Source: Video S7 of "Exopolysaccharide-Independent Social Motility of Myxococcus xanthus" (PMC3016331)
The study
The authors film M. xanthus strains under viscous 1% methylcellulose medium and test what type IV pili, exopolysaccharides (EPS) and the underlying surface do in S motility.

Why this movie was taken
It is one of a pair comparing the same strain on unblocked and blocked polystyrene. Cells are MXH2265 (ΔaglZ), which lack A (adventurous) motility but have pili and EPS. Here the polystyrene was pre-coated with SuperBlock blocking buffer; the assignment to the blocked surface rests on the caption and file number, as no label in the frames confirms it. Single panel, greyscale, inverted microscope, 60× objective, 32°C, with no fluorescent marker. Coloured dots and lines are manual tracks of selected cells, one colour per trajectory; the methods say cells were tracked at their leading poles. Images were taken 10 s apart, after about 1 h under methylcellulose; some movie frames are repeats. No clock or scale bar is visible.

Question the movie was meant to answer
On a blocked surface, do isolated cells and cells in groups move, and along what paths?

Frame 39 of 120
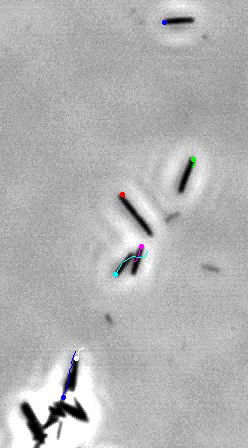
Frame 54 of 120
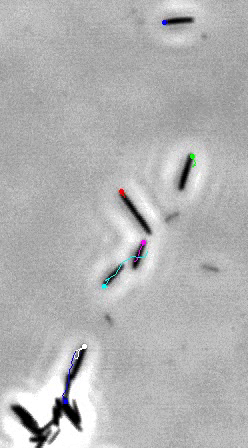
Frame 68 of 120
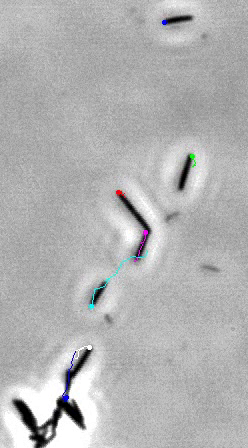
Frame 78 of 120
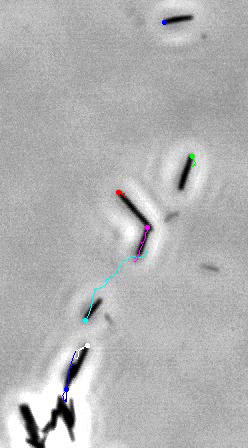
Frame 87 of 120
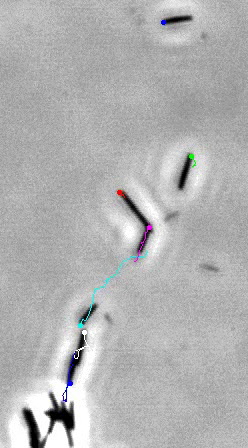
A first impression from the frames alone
Two separated cells turn toward each other before touching, and the partner's free pole seems to follow the short rod's bearing. Seen: the partner's exposed pole swings outward toward the side where the short rod lies by about frames 54-60, and the cell looks slightly bowed. The short rod's path then bends toward the partner at about frames 60-68. As the short rod comes round, the partner swings back into line with it (frames 80-87) and both close the gap. The notes treat the swing as a pivot and the bend separately, but order and direction fit a two-way interaction beginning while the gap exceeded a cell length. Inference: a long pilus, an EPS strand or shared deposited EPS could link them. Bowing would fit a sideways force on the free pole. One encounter could be chance.

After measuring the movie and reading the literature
A pivoting cell pair, not mutual steering
In one encounter, two bacteria seem to turn toward each other across a gap, but one is part of a touching pair that splays open and it points away from the newcomer for most of the approach.

This is one encounter in one movie. The deciding tests, labelled pili or EPS and many approaching pairs of this strain, cannot be run here. The test for EPS-bearing cells in Video S5 failed its own 2-degree control, so it is not a negative.

The reader saw a short rod and a 'partner' cell turn toward each other across a gap. Both movements are in the pixels; the link between them is not. The file has 25 distinct images and little drift.

The free pole does not follow the newcomer. It comes within 10 degrees of the rod's bearing in 1 of 9 images from frame 49 to 87, at frame 54. From frame 59 it points 18-36 degrees away. Heading does not correlate with bearing (Spearman -0.34 overall, 0.03 during the encounter). A weak lagged correlation (0.3-0.4, bearing one step ahead) is the only sign in favour and rests on about ten steps.

The partner is two rods. The blue rod slides along the white one until they touch near end to end; the white rod then opens from 8-13 to 40 degrees while the span between their outer tips grows from 44 to 60 px. As blue slides back, span falls to 49 px and white closes to 13 degrees. The 'bow' is their junction; the white rod is nearly straight while splayed. Heading follows span (0.67), but the two share a tip and step changes correlate only at 0.33. An outline recheck was mixed: area rises with heading at 3 of 3 thresholds, while thickened length gives the predicted sign at 2 of 3, neither significant over the full series, and none at the third. So the pair's own geometry is the likeliest cause, at about 0.6. What supplies the force is untested.

The short rod does turn, with two steps within 3-7 degrees of the white tip's bearing; later steps diverge. Its net course over frames 59-78, 16 degrees, fits the cluster apex better than the white pole. A one-way pull toward the group is a fair inference, unseen.

As rough background, swings of at least 26 degrees within five steps occur in 6 of 40 tracks in S5 and 4 of 40 in S2, so chance is possible.

Fig 4B plots this field and these tracks; the text reports only that grouped cells stay motile. Figs 3, 5, 6 and 7 cover pulls toward chitosan, EPS left on surfaces, groups and the model. An earlier model has a pilus pull and reorient one cell toward a group that hardly moves. Nothing new is supported.

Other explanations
1) Mutual two-way guidance through a pilus or EPS strand (first reader), about 0.06. For: 7-10 µm is not absurd for pili, and the turns of both cells fall within a few images. Against: heading near bearing in only 1 of 9 images f49-87, no positive correlation, no single-cell bow. Not testable: pili and EPS are unlabelled.
2) One-way pull of the short rod toward the group, about 0.4 (can coexist with the splaying pair). For: net f59-78 course 16 deg, 32 px; bearing to the cluster apex 15-16 deg (apex position set by eye), white pole 5 to -4 deg. Against: one rod; persistence or a random turn would also do. Net course f44-59 was 50 deg, so a turn did occur.
3) Chance swing of a loosely held rod, about 0.25. For: swings of at least 26 deg within five steps occur in 6/40 tracks in S5 and 4/40 in S2; windows over 20 deg are 5.1% and 1.5%. Different surface age or strain, so only a rough background.
4) Drift, splice or display artefact, under 0.02.

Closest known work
PMC2230681 (opened, passages): swarming model in which a leading-end pilus attaches to a nearby group, pulls the cell forward while the group hardly moves, and reorients only the cell whose pili attached. Same: one-way approach of the short rod. Differs: a model, and no reciprocal turn.
PMC3016331 (source, opened): same film and tracks; one-way pulls toward chitosan; shed-EPS anchoring. Differs: no claim of mutual turning.
PMC4731782 (opened, passages): single-cell tracking in the same methylcellulose assay, without neighbour effects.
PMC4928896, PMC9109919: search results only, not opened.
Left as new: nothing supported; only an undescribed pivot of one pair in one movie.

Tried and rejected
Heading-bearing correlation and lags: f44-83 step changes -0.63 at zero lag; weak positive 0.31-0.32 (tip) or 0.43 and 0.09 (pivot) when bearing leads by 1-2 steps, negative at lag 3; about ten steps, so not meaningful, but lag 1 is the only sign in the reader's favour. Bowing. Population turning toward the nearest pole, lagged headings and sign-flip null: S5 -0.75 deg, p 0.36, 48 pole-tracks; S2 0.00 deg, p 0.99, 61 pole-tracks. A +2 deg injected control was detected in S2 (p<0.001) but not S5 (p 0.12), so S5 is no usable negative and S2 cells lack EPS. Displacement toward neighbours: S5 -0.95 px, p 0.22; S2 0.09 px, p 0.73. Overlap from outline: mixed. Not run: whether other touching pairs splay when overlap is lost. Searches found no report of reciprocal pre-contact turning.

